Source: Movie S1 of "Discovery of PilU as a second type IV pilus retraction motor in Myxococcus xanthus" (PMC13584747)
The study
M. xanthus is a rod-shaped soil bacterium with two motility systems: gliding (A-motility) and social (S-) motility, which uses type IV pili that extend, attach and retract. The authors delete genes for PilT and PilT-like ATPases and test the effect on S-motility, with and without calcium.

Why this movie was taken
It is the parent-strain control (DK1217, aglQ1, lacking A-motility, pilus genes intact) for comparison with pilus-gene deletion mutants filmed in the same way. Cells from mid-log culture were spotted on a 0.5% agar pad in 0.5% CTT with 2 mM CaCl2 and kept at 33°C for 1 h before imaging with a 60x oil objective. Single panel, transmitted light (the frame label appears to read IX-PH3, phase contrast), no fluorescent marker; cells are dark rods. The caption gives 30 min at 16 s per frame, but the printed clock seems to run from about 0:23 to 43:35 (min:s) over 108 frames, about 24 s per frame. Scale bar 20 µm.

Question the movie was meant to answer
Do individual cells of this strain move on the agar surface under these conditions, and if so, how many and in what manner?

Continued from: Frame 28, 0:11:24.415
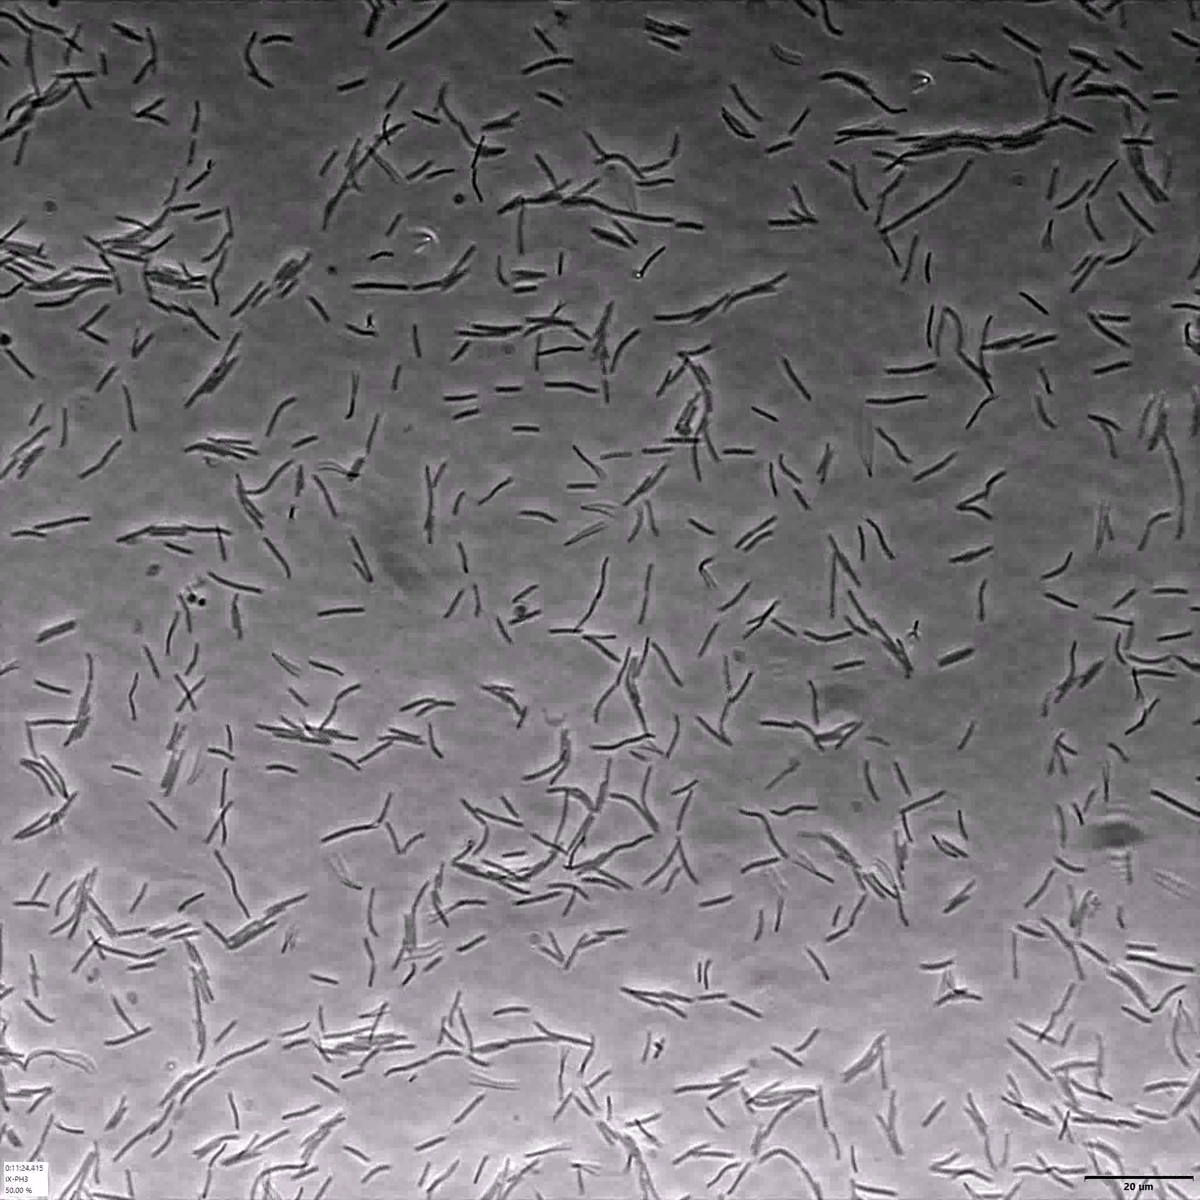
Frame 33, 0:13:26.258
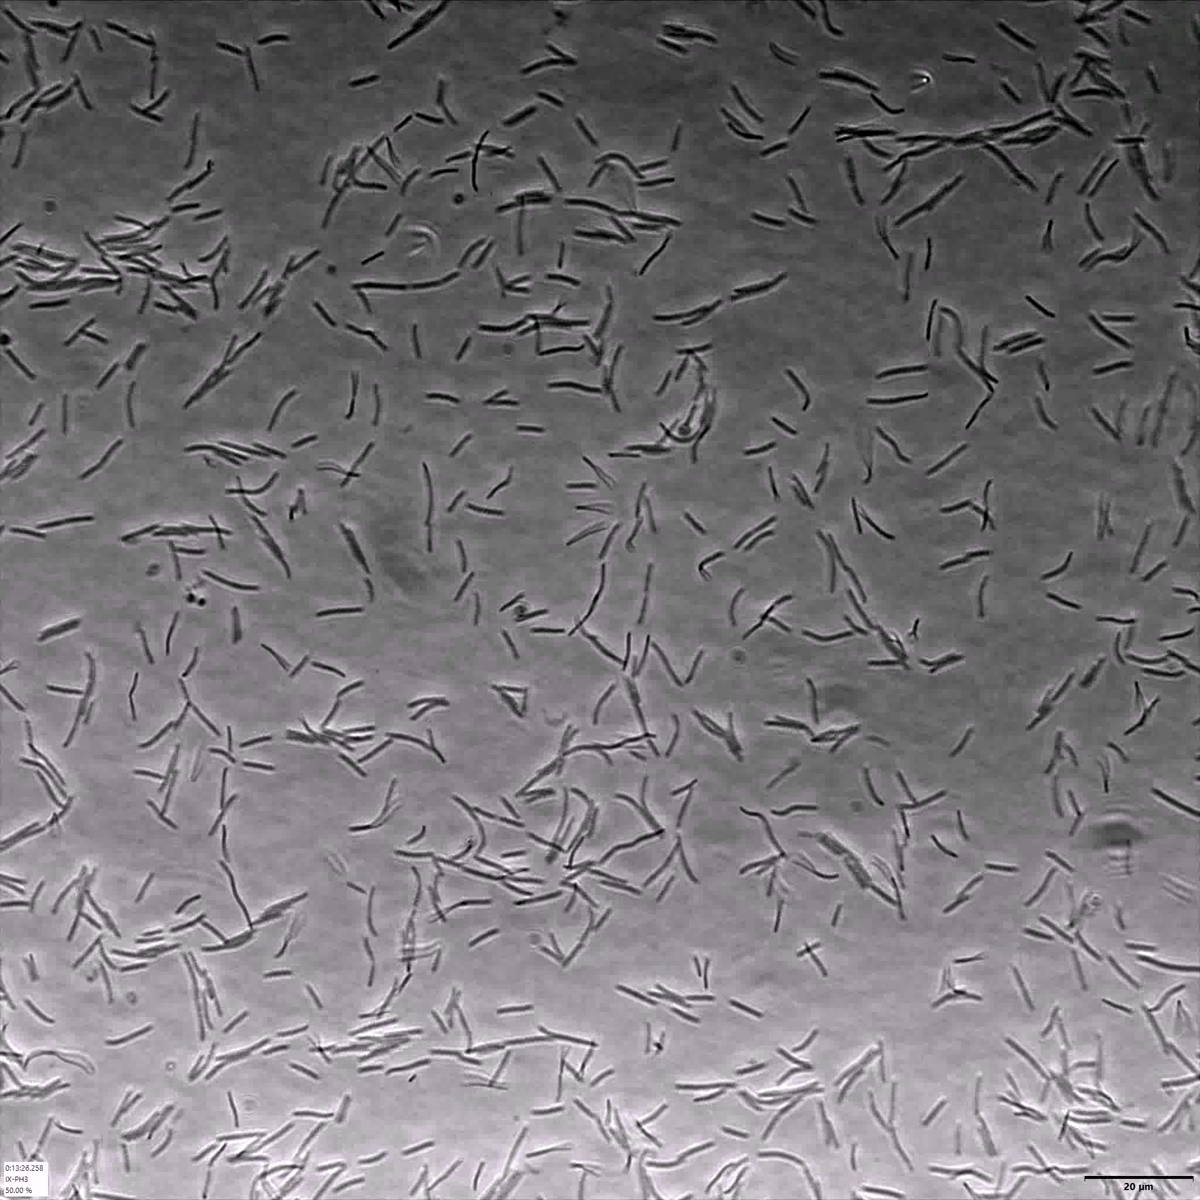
S-motility is exchanging connections between groups rather than steadily building longer files, so the joining trend in the last note looks temporary. At the lower left, the diagonal stream loses its lower part, which breaks into separate short sets. Nearby, cells fill the gap between an upright bundle and the horizontal bundle below it, within the first minute, and this bridge persists. The upper-right stream also splays, with one rod now angled off its flank.

The small branched group seen earlier holds its shape for almost a minute. Two of its rods then detach and move a few micrometres toward the larger cluster beside them, leaving partners behind. Such selective departure fits pili at individual poles pulling on new anchors, perhaps cells or exopolysaccharide in that cluster, although release of weak adhesion could contribute. Two crossed rods also separate into a fork. Several isolated rods still barely move, so activity remains uneven.

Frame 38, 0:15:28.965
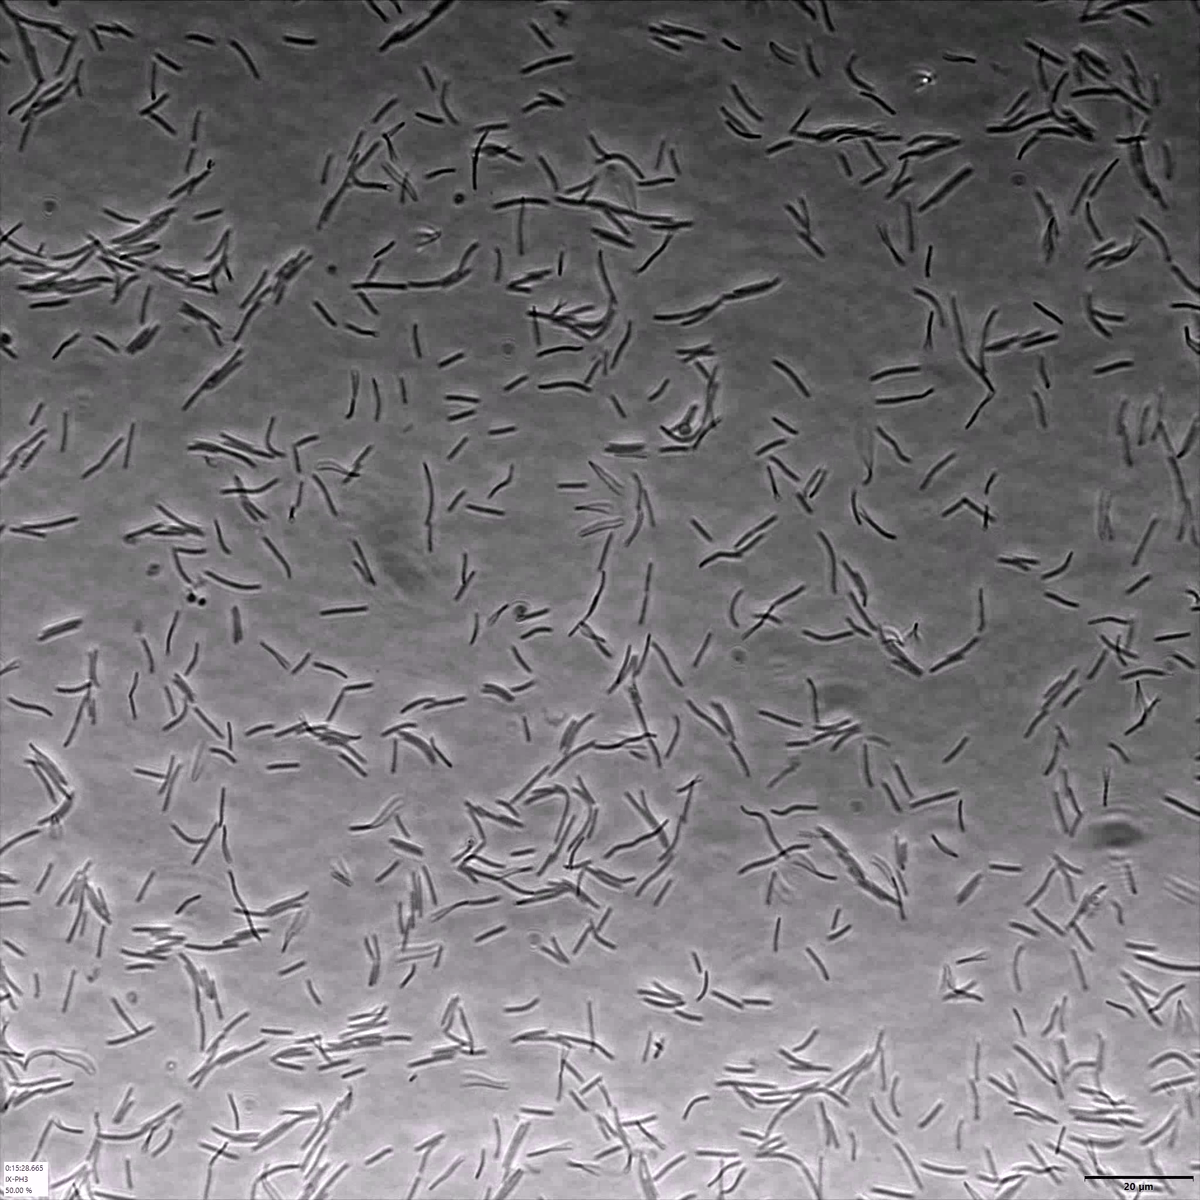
S-motility keeps groups short-lived, and two of the links described earlier now fail. The upper-right stream breaks in two within about the first minute. Its inner half spreads away and reaches rods that had lain apart beyond its end, while the other half stays with the crowded group beside it. The lower-left bridge also does not last. Its rods hold for roughly a minute, then appear to slide into the horizontal bundle below, leaving bare agar behind, and that bundle's long file breaks up too. Loss of one contact as another forms is what pili pulling toward different anchors would probably produce.

Small sets show the same lengthwise slipping. One compact pair slides into an end-to-end file, while a nearby triangle of rods holds for well under a minute and then collapses into a more aligned set. Retraction along the cell axis could align rods this way, though passive pivoting remains possible. Some isolated rods and a widely spaced parallel pair barely move, so activity stays uneven.

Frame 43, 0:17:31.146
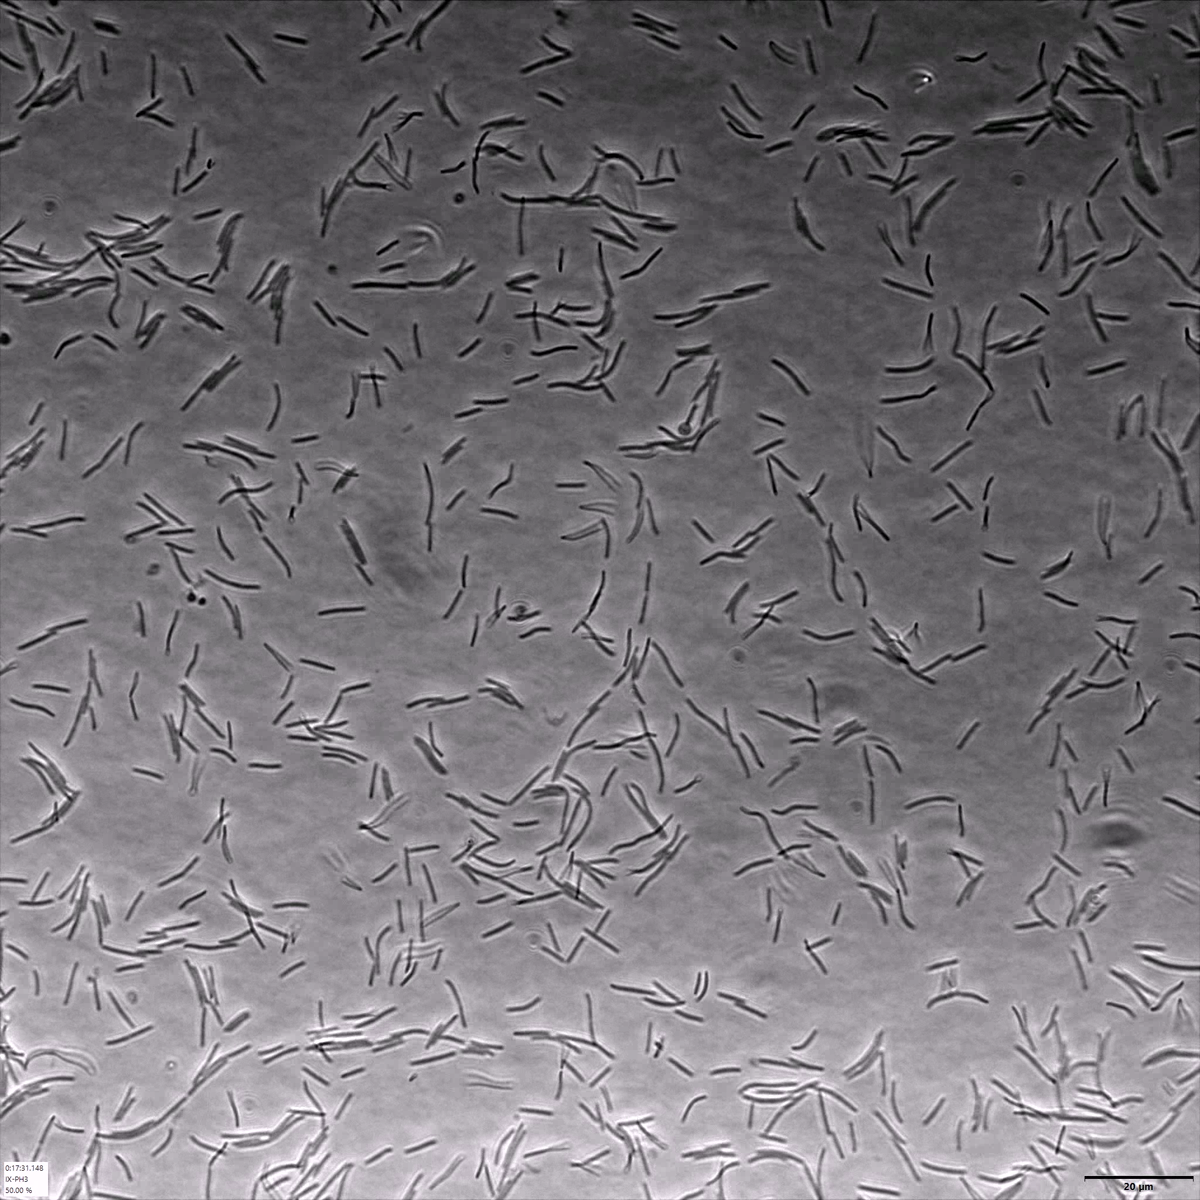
S-motility is again joining neighbouring groups along shared lines, while other groups contract or lose cells, so there is still no lasting trend. At the lower left, the horizontal bundle extends toward the small cluster beside it and forms a nearly continuous stream about 45 µm long; below it, two diagonal sets close their gap. A compact pair nearby slides gradually into an end-to-end file. The opposite happens at the upper left, where a diagonal file shortens into a compact, more upright bundle. Aligned rods seem free to slip either way, probably depending on where pili find anchors.

One rod leaves a Y-shaped contact group, crosses about 7 µm of bare agar within the first minute, then nearly stops without touching a neighbour. Its destination offers no obvious contacting cell, so the pili may have gripped the agar, deposited exopolysaccharide or a more distant cell. The widely spaced parallel pair and several lone rods still barely move.

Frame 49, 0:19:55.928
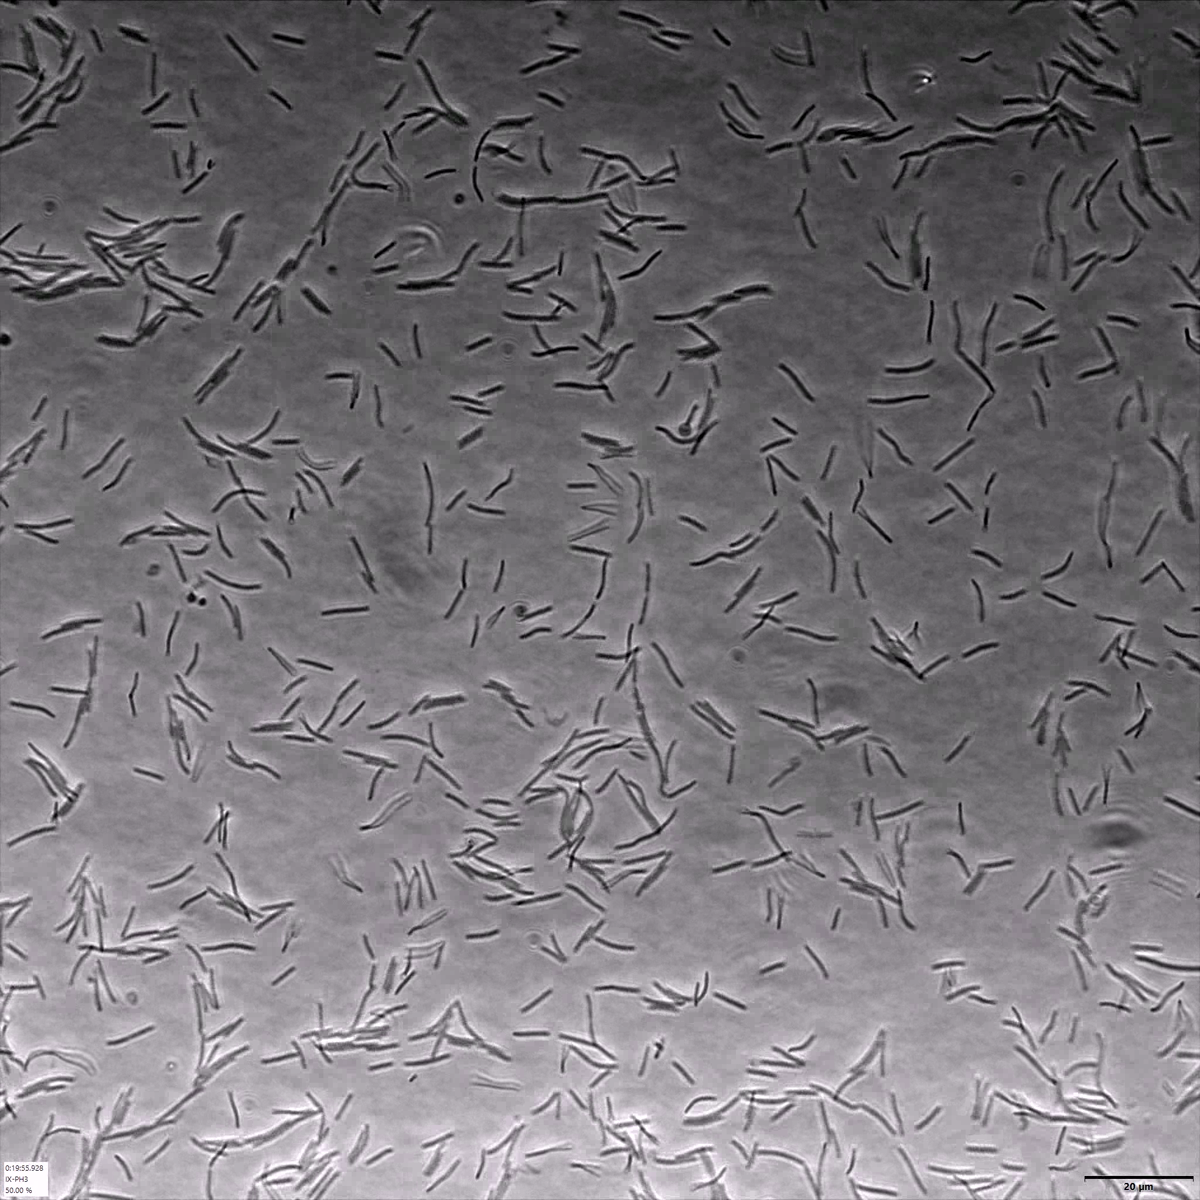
S-motility is again linking some groups while pulling others apart. At the upper left, the compact bundle noted last time opens back into a diagonal file and, in the second half of the interval, its upper end reaches the file above it, making a nearly continuous stream about 43 µm long. That reversal within minutes shows that contraction had not locked the cells together. The lower-left stream loses its continuity instead: as a nearby rod descends onto it, its inner half becomes a separate triangular group.

In the central ring, the long diagonal chain holds for most of the interval, then abruptly splays into a side-by-side stack. Opposing pulls along a chain could keep it taut until one attachment fails, though pili and tension are not visible. Below the ring, several upright rods gather into a loose rank yet stay visibly apart. Exopolysaccharide or pili spanning the gaps could guide them. The crossed pair and several lone rods barely move.

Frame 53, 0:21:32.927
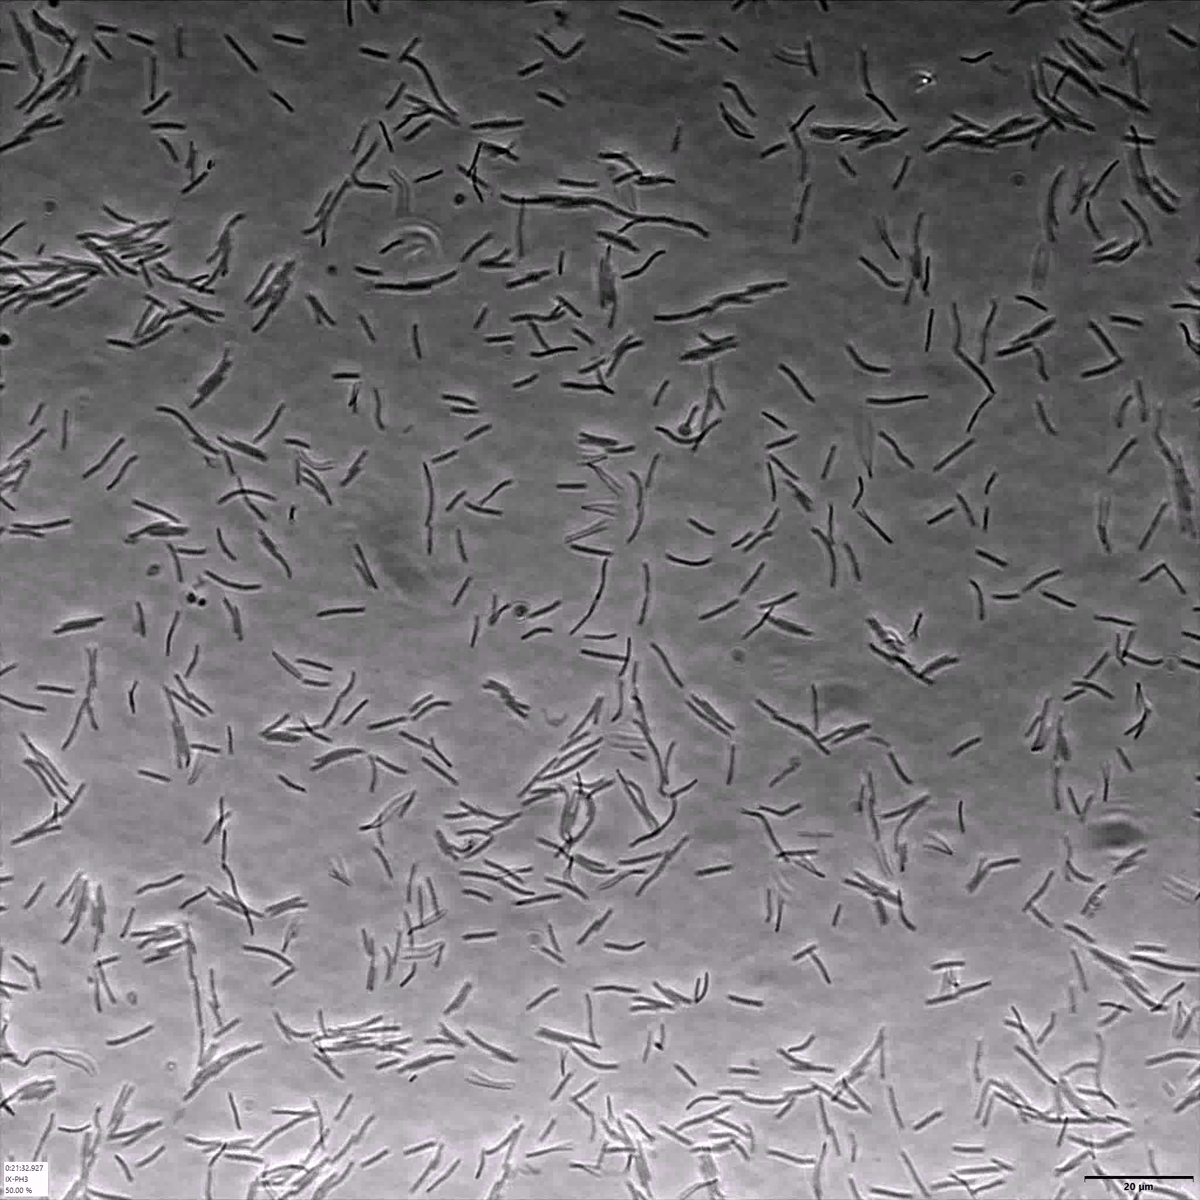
S-motility again swaps one set of contacts for another, and long files prove fragile. At the upper left, the roughly 43 µm stream holds at first, then parts around mid-interval: its lower cells contract into a compact side-by-side bundle, leaving bare agar below the upper rods. At the lower left, the horizontal group slides inward off the upright fan and joins the top of a vertical file, while the diagonal stream below that file loses its lower half. A cell pulled toward one anchor would probably shed its trailing contacts this way.

The loose upright rank below the ring breaks up and a triangle nearby collapses, so neither was a stable arrangement. Near the centre-right, one rod of what is probably the long-still, widely spaced pair shifts about 8 µm across bare agar while its partner stays put. This argues against permanent pilus loss in that cell and favours intermittent anchoring or activity. Several other lone rods remain fixed.

